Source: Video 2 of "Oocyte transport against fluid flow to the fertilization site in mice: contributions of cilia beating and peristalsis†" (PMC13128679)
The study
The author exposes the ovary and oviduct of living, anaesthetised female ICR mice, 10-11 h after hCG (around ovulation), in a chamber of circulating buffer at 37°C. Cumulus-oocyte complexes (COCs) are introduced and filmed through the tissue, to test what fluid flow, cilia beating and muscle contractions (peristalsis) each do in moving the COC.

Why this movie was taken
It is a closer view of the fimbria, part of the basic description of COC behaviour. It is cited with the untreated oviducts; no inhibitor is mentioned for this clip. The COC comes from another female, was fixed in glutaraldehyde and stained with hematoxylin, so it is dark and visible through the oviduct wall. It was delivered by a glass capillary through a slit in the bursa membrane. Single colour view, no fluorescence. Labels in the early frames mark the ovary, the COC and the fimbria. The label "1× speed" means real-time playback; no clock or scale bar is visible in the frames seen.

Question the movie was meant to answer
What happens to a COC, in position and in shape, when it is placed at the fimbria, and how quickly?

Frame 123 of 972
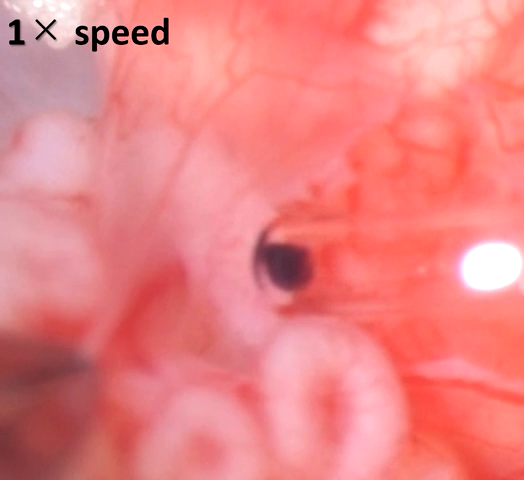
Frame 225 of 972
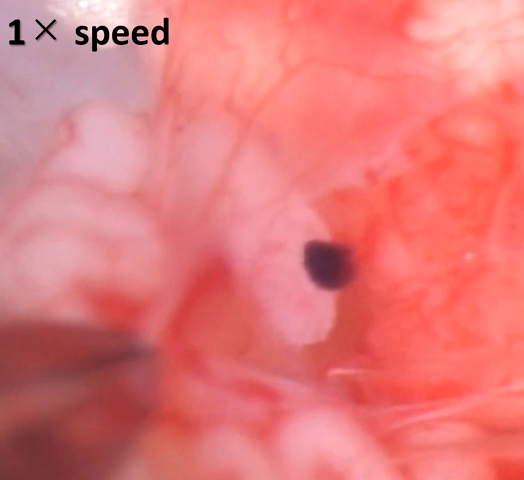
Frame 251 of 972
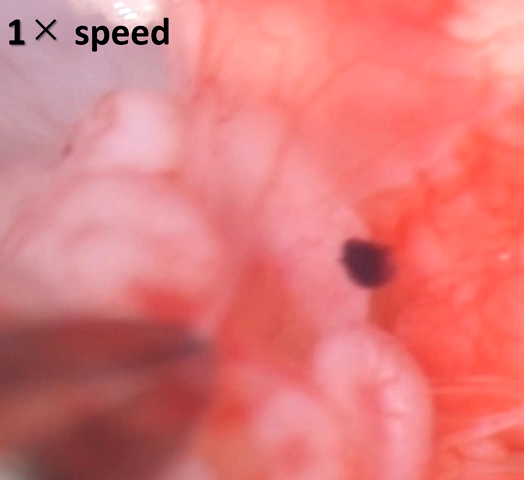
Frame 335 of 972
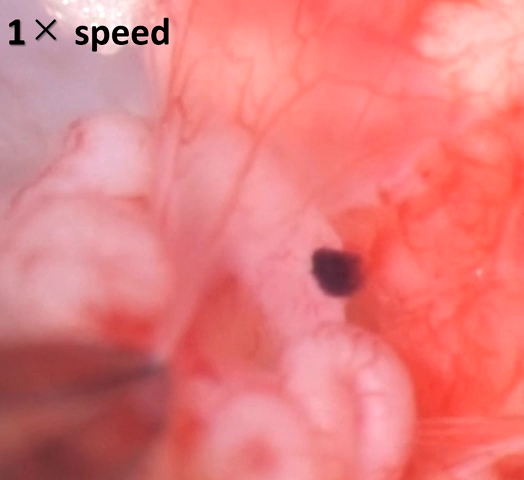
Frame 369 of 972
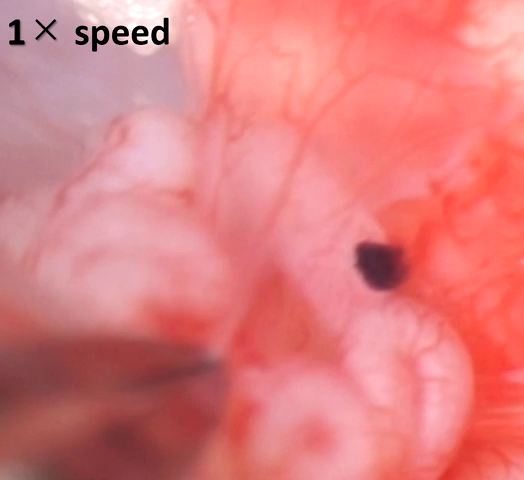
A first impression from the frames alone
Long hold followed by accelerating intake of the same COC. Frames: the COC sits at one site on the rim from about 95 to 449. It then shifts inward slowly (475-569) and becomes covered faster (697-819). A constant ciliary pull on a freely sliding object should not give a long stall and then acceleration. Inference: contact may have to spread until enough ciliated surface grips the matrix, some rim bonds may have to release first, or the moving COC may only later reach the inward-sweeping folds. The glass passing over the COC around 412-449, just before the shift, could also have triggered it.

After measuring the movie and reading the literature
Egg mass enters slowly, then faster, once
In one recording an egg mass placed on the lip of the mouse oviduct barely moves at first and is then taken in faster, but a second recording shows no early pause, instruments disturbed the tissue at the key moments, and the cause was not tested.

The mechanism cannot be tested here: no movie shows cilia, contact area or a pickup free of instruments. What remains is one cumulus-oocyte complex (COC) in one movie, and the one other movie that could show an early hold does not.

The clip opens on a frozen title still. When it moves, the COC is still in the mouth of the capillary, pressed on the rim; the mouth is clear of it by about frame 195. The first 100 frames of the claimed hold are therefore capillary contact.

From 195 the COC moves little. Its centre stays about 6 px inside the fitted rim to frame 340, for a COC about 45 px wide. Against the rim above, which no coil covers, it goes from 0 to -5 px by about 409, and flap contact on its upper border climbs from 0.54 to 0.60. Inward shift thus precedes the glass that returns at 407. Whether it creeps from release or first holds for some 50 frames is unsettled: two of four fits allow a zero initial slope.

Larger shifts follow, in steps: -8 px at 431-500, -18 at 500-570, a pause to about 640, -25 by 700-760. The border index steepens at frame 612. Against a clean acceleration, the rim-above distance fits a straight line as well as one break, and the COC's left edge slows after 537. The first step follows the glass dragging the coil away; the later break coincides with tissue stretch. Handling may have contributed to both.

Visible area misleads. In Video 1 it is flat for about 160 frames while flap contact rises from release, fastest first. Dark area cannot fall until tissue covers the near side. Video 1's later entry is hidden by a coil, so acceleration is untestable there. Videos 3, 4, 5 and 7 begin after pickup.

The simplest account, about even odds, is slow movement over the outer rim and faster entry once folds surround the COC. The paper reports no pickup after cilia inhibition, so cilia are probably the motor; that contact area sets speed is inference. Bond release or a contact threshold has no specific support.

The paper's text does not describe this in the parts read, but Figure 1D plots a shallow fimbrial segment, then a steeper infundibular one, for Video 1. Supplementary Figure 3 gives pickup times only. Nothing closer was opened. Interest is low.

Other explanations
1. Handling (glass, coil, forceps) sets the fast phase: about 30%. For: glass at about 407-435 drags the coil off the flap and clear shift follows from about 450, with one-break fit at 417; glass seen again near 637 and tissue stretch after 600, beside the break at 612. Against: inward shift is already present before 407. Cannot be separated here; no untouched repeat exists among the movies.
2. Flap turning face-on or folding over a fairly still COC, so intake is partly view: about 15% as main cause. For: frilled tip and converging folds become visible only later. Against: the COC becomes blue under tissue and disappears, so it really enters.
3. True stall, then rim-bond release or contact threshold: about 5%. For: near-zero movement at 195-260 and a first-segment slope that includes zero in two of four pre-glass fits. Against: no sharp release before the glass; Video 1 has no hold.

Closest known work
PMC13128679 (source; opened) is the nearest paper opened. Same: this preparation; Figure 1D plots slow fimbrial then faster infundibular progress; pickup absent after cilia inhibition. Left as new: only the within-rim time course of one COC (slow phase, steps, about 570-640 pause). Not opened, search openings only: PMC4450483 (progesterone and mouse oocyte-cumulus transport), PMC4538602 (in vivo ciliary mapping), PMC9040664 (fertilization review); no rim kinetics in the openings. Hamster work on adhesion-dependent pickup (Talbot and colleagues, 1999) is recalled only; an attempt at PMC25149 failed, so it is a lead and not a test.

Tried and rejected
Raw centroid: dominated by field motion. Ovary-notch and mesentery templates: disagree as tissue stretches, notch match scores fall to about 0.4-0.5. Full-rim fit at 345-430: corrupted by the coil, excluded. Full border ring in Video 2: coil counts as flap, so the upper half was used; Video 1 used the full ring, so index values are not comparable between movies. Visible area as a speed measure: rejected, flat while border contact changes in Video 1. Flap width: noisy. Literature searches gave no closer open paper.

